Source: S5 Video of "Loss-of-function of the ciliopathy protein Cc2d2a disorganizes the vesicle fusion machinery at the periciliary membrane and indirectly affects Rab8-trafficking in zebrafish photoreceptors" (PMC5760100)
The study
The authors use live imaging and electron microscopy in zebrafish photoreceptors to examine the small GTPase Rab8, whose part in carrying opsin (light-detecting protein) to the outer segment is debated, and the ciliary transition zone protein Cc2d2a.

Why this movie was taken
It is the wild-type cone recording, one of a set covering rods and cones, two Rab8 paralogs, and wild-type and cc2d2a mutant fish. An anaesthetised, agarose-embedded larva, 5 days post fertilization, expresses mCherry-tagged Rab8a in cones from the alpha-transducin promoter; grey levels show mCherry. Single view, one focal plane, spinning disk microscope, 60x objective, 1 frame per second, displayed at 15 frames per second. Methods give 10 min recordings; this file has 451 frames, so it may be shorter. No clock or scale bar is visible in the first and last frames. Labels in the first frame: OS outer segments (top), IS inner segments, S synapse (bottom). The black corners are outside the image.

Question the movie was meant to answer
Where is tagged Rab8a in living wild-type cones, and how does its signal behave over time?

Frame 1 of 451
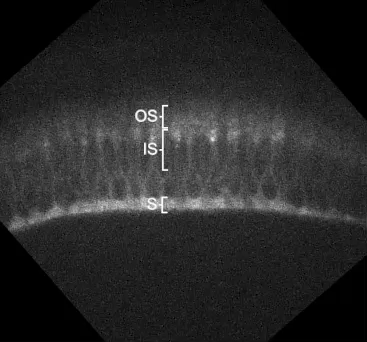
Cone photoreceptors stand side by side here, each a polarised cell that makes opsin in its inner segment and passes it through a narrow connecting cilium to the light-sensing outer segment, while its opposite end forms a synaptic pedicle. Outer segments are renewed continually, so membrane cargo must keep reaching the base of the cilium, where Cc2d2a sits in the transition zone. Rab8 is known from other work to cycle between a GTP-bound, membrane-attached form and a GDP-bound form that can be extracted into the cytosol. Whether it carries opsin vesicles to the cilium is the debated point, and this wild-type recording asks where tagged Rab8a sits and whether it moves.

At the start, mCherry-Rab8a is concentrated at both ends of the cones. It fills a nearly continuous band of pedicles, and it gathers in patches and a few compact puncta in the apical inner segment, just below the outer segments, as expected for membranes near the ciliary base. Fainter signal runs along the cell bodies and skirts dark ovals, probably nuclei that exclude the protein. The outer-segment zone carries a haze that is stronger than the cell-body signal near its base and fades outward, which could be out-of-focus light from apical Rab8a or some protein in the outer segments. Expression is driven by a transgene, so some of the diffuse pool may reflect excess protein. One frame cannot show whether the puncta are mobile carriers or stable compartments.

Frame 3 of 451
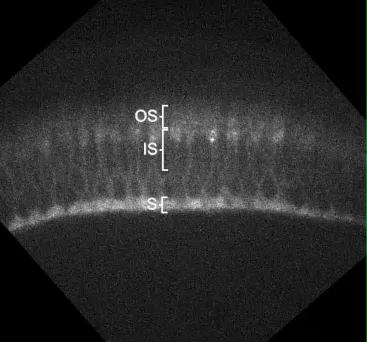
The cones keep the same two-ended distribution of Rab8a over these two seconds, and their apical puncta hold still. The pedicle band and the broad apical patches keep their place, so any exchange of Rab8a between membrane and cytosol is not shifting the overall pools on this timescale.

In the brightest cone, the apical signal resolves into a lower, brighter punctum and a dimmer one just above it, apart by about a tenth of the distance from the apical band to the pedicles. These could be neighbouring vesicles or endosomes, or Rab8a on parts of a larger compartment. Both stay at their levels in every frame, which argues against rapid directed travel over these seconds. A neighbouring cone keeps a small punctum at the lower edge of its apical patch. Brightness flickers from frame to frame, but in these dim cells that is about what photon noise alone would give, so it does not report carriers moving or Rab8a leaving membrane.

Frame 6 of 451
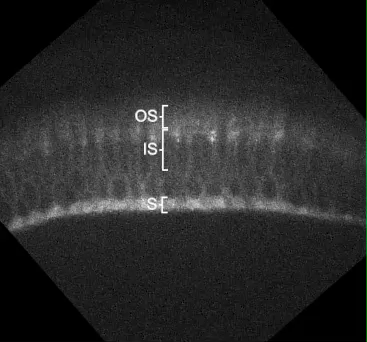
The cones keep their apical Rab8a compartments in place over these three seconds, and the puncta within them are the same ones as before. In the brightest cone, the two puncta persist just below the outer segment at unchanged levels, with the lower one brighter in every frame. Their small swings in brightness stay close to photon noise, so they give no evidence that vesicles jostle or that Rab8a binds and leaves these membranes within seconds. The pair looks like two stable Rab8a-bearing structures, perhaps tethered vesicles, endosomes, or parts of one recycling compartment.

A neighbouring cone, two or three cells away, holds a compact punctum at the lower edge of its broader apical patch, where it has been since the first seconds. It is therefore a standing structure and not a newly forming site of Rab8a recruitment. No punctum enters an outer segment, and the pedicle pool is unchanged.

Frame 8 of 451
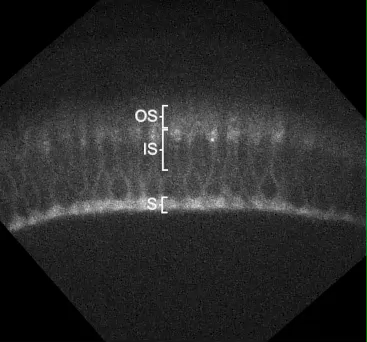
The cones keep their apical and synaptic Rab8a pools in place, and the brightest cone's two puncta again hold their levels and their order of brightness over these two seconds. A carrier heading for the cilium should change level below the outer segment, and neither punctum does.

The neighbouring cone shows the first change that rises above frame-to-frame noise. Its lower punctum begins to dim while Rab8a becomes more concentrated in the patch above it. The lower membrane may be losing Rab8a or slipping out of the focal plane while the upper one gains, but two seconds are too short to choose. Rims of Rab8a around the dark ovals keep the same contrast, so nothing suggests that the whole tissue has shifted in focus. This makes a local rearrangement in that one cone more likely.

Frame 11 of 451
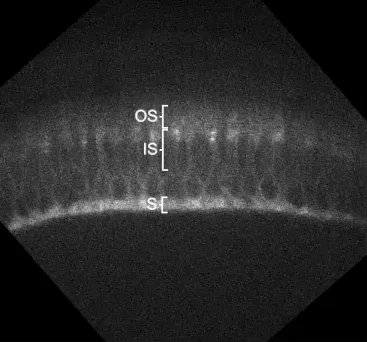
The neighbouring cone rearranges Rab8a within its apical compartment over these three seconds. Its lower punctum keeps fading while the structure above it tightens into a brighter, more compact spot, completing a shift that began a few seconds ago. Rab8a may be gathering on the upper membrane, or two membranes may be sliding together along the cell axis. Because the change builds over several frames and the neighbours do not share it, local movement or recruitment fits better than a focus shift.

In the brightest cone, both puncta stay at their levels below the outer segment and end at similar brightness, within the noise of earlier frames. Two stable membranes, perhaps tethered vesicles or parts of one recycling compartment, remain the simplest reading there. No punctum travels into an outer segment, and the pedicles keep their large Rab8a pool.

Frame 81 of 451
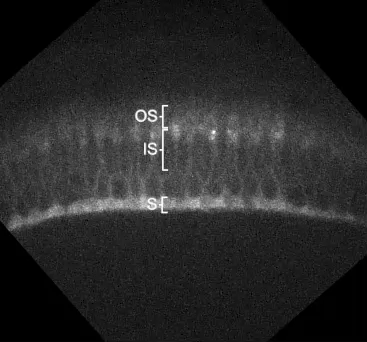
The cones keep individual Rab8a puncta for more than a minute, and some of these now move slowly along the cell axis. In the brightest cone, the two puncta stay resolved through all 70 seconds. The lower one holds its level for about 40 seconds, then edges toward the outer segment as it dims, while the upper one brightens and overtakes it in the last few seconds. The neighbouring cone shows this more clearly. Its two puncta both shift apically from about 60 seconds, by roughly a twentieth of the distance to the pedicles, while a small third one below stays put. Separate movement inside one cell cannot be tissue drift.

Motor-driven vesicles in other cells often cover about a micrometre per second, so this creep fits tethered or frequently paused membranes better than a steady run to the cilium. One faint punctum in another cone lies inside the labelled outer-segment zone throughout. It may belong to a taller or overlapping inner segment, and it is not in transit. The pedicles keep their large pool, although steady brightness does not reveal exchange.

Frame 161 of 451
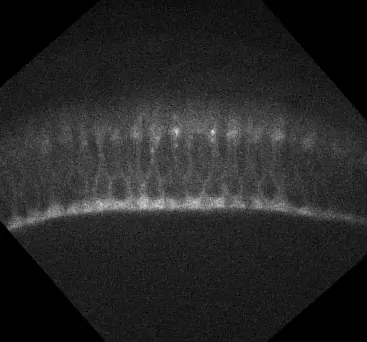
The cones move Rab8a-bearing membranes in both directions along their axis over these 80 seconds. In the brightest cone, the lower punctum dims as it closes on the upper one, and by about 100 seconds only one spot can be resolved, as if they had met or one had lost its Rab8a. From about 120 seconds a fainter punctum sits again near the lower level.

A cone on the far side of the neighbouring one, now clear of the fading labels, sends a compact punctum toward its cell body from about 145 seconds, with a fainter spot farther along. This is directed movement away from the ciliary base, probably on microtubules. In the same region, a much fainter spot climbs for about 15 seconds from the top of the apical patch into the labelled outer-segment zone. It could be a carrier heading for the cilium or one in an overlapping cell.

The neighbouring cone concentrates Rab8a into one bright spot, with a small punctum beneath that brightens, and another faint spot appears in its outer-segment zone. Nuclear rims are no sharper than before, so focus does not explain these movements.

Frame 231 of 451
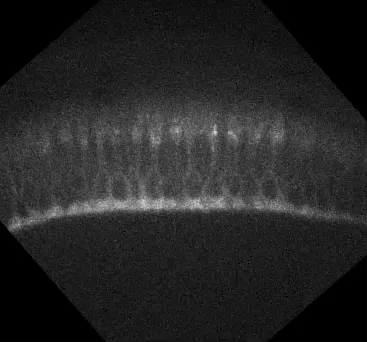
The cones show that Rab8a membranes shuttle, because one that left the apical pool now comes back. In the cone that sent a punctum toward its cell body, it travels on until about 176 seconds, having covered about a fifth of the distance to the pedicles in some 30 seconds. Rab8a in that cell then returns in irregular steps and is back in the apical patch by about 225 seconds. This back-and-forth fits opposing motors or repeated capture and release better than one-way export to the synapse.

In the neighbouring cone, the small lower punctum moves up within about 10 seconds, joins the bright spot, and that spot later softens. In the brightest cone, the fainter lower punctum leaves toward the cell body in the last ten seconds, while a second spot appears just above the main one. The stretched signal is therefore several puncta in line, and not clearly a tubule, although Rab8 does mark long tubular membranes in other cells (PMC11980590).

The faint spot in the neighbouring cone's outer-segment zone stays near one level, and the pedicles keep their pool.

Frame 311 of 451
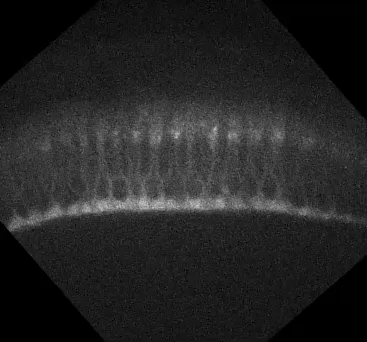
The cones again send Rab8a puncta out of the apical pool and take them back over these 80 seconds. In the brightest cone, the punctum that was leaving keeps moving toward the cell body until about 258 seconds, ending about a fifth of the way from the apical pool to the pedicles. It then turns and creeps back, slower than it left, and at the end lies below two other puncta near the ciliary base. Another cone, on the far side of the brightest one, makes a shorter trip, dipping and returning within about 30 seconds. The cone that shuttled earlier releases a further punctum, which moves away from about 265 seconds and has not returned.

These excursions start at different times and take different directions in adjacent cones while the tissue stays put, so neither focus nor drift explains them. Reversal suggests bidirectional motors or tethers that let go and recapture. The neighbouring cone keeps two puncta close together in its apical patch. No punctum is seen to pass from the apical pool into an outer segment here, though carriers too dim or fast for one frame per second would be missed.

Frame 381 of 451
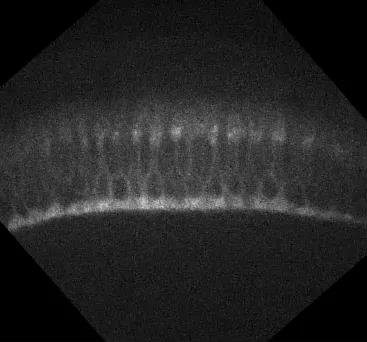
The brightest cone recovers its travelling Rab8a membrane, as the punctum that had gone toward the cell body rejoins the one near the ciliary base by about 330 seconds. From then on, two main puncta, an upper and a lower, persist at steady levels for the rest of the 70 seconds. Their second-to-second changes in shape are within noise, so this is a standing pair that gains and loses members, not one that forms and dissolves each second.

The cone that released a punctum earlier does not visibly get it back. That spot fades on the way to the cell body by about 330 seconds, having left the focal plane or lost its Rab8a. The neighbouring cone has one punctum that rises toward the outer segment, drops back and merges with the others, so its broad patch again contains moving parts.

In the dimmer region between these two cones, a small punctum stays for the whole interval at the labelled border with the outer segments, more like a membrane docked near a ciliary base than a carrier. None is followed into an outer segment.

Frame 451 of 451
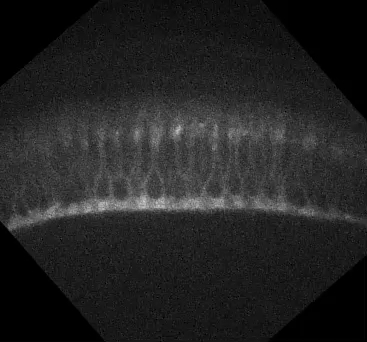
The cones end the seven and a half minutes still shuttling Rab8a puncta between the ciliary-base pool and the inner segment. In the neighbouring cone, puncta move toward the cell body from about 380 seconds, turn near 415 and return within some 25 seconds, and their arrival leaves the bright, slanted spot that lasts to the end. The gathering at this site is thus the return of membranes that had left it.

The formerly brightest cone does the opposite at the same time. Its apical puncta dim to a narrow streak, while its lower punctum leaves at about 420 seconds and keeps moving toward the cell body through the last frames. Opposite movement in nearby cones rules out tissue drift. Nuclear rims sharpen slightly, so focus may affect brightness but not these paths. Between the two cones, the small punctum at the outer-segment border does not advance, as if docked.

The recording supports lasting apical and synaptic Rab8a domains, with persistent puncta that move out and back along the axis of the inner segment. Because opsin is unlabelled, it neither shows nor excludes a role for Rab8a in carrying it.

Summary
Cones make opsin in the inner segment and pass membrane through the connecting cilium to the outer segment, while the opposite end releases transmitter. Throughout these seven and a half minutes, mCherry-Rab8a stays concentrated in the apical inner segment and in the synaptic pedicles, with weaker signal along cell bodies and around probable nuclei. All pools dim by roughly a tenth to a sixth, probably through bleaching.

Within the apical pool, puncta are persistent objects that move slowly along the cell axis. The initially brightest cone keeps two puncta for about 90 s until the lower one fades or merges near the upper. Another punctum leaves it at about 220 s, turns near 258 s and is back by about 330 s, and one leaves again at about 420 s. A cone on the far side of the neighbouring one sends a punctum toward the cell body at 145–176 s and has Rab8a back in its apical patch by about 225 s. The neighbouring cone's puncta leave at about 380 s and return by 440 s.

The likely system is a lasting membrane domain near the ciliary base whose vesicles or endosomes move out and back, probably on microtubules with opposing motors. Exchange of Rab8a between membrane and cytosol is likely but not measured.

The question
Tagged Rab8a sits in the apical inner segment and pedicles from the first frame to the last. Its large pools are steady, while individual puncta shuttle apico-basally. The clearest trips cover about a fifth of the distance from the apical band to the pedicles in 25–40 s, and most are reversed. Adjacent cones move in opposite directions while the tissue is still, so drift and focus do not explain this. Second-to-second flicker is mostly photon noise. Companion rod recordings of Rab8a show similar axial movement, and earlier work described dynamic Rab8 puncta in zebrafish photoreceptors (PMC3555742).

Delivery to the outer segment is not resolved. One faint spot climbs into the labelled outer-segment zone at about 144–160 s, and a few others sit there, but their cells cannot be assigned. Opsin is unlabelled and the mutant absent, so opsin transport and dependence on Cc2d2a remain untested here.

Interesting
1. Rab8a puncta leave the ciliary-base region and come back, at different times in different cones. Confidence is high for the movement and low for its cause. Motors reversing, or tethers releasing and recapturing, would look alike. Disrupting microtubules or dynein while tracking puncta in three dimensions could decide.

2. Faint puncta lie in the labelled outer-segment zone, some for minutes near one level, and one climbs into it. They could be docked at ciliary bases of taller cones, in overlapping cells, or inside outer segments. Confidence is low to moderate. A basal-body marker and an outer-segment membrane dye in sparsely labelled cones would place them.

3. The pedicles keep a large Rab8a pool, which could serve synaptic membrane recycling or simply be cytosolic protein in a bulky compartment. Persistence is certain, function is not. Comparing free mCherry, GDP-locked Rab8a and endogenously tagged Rab8a would test this.

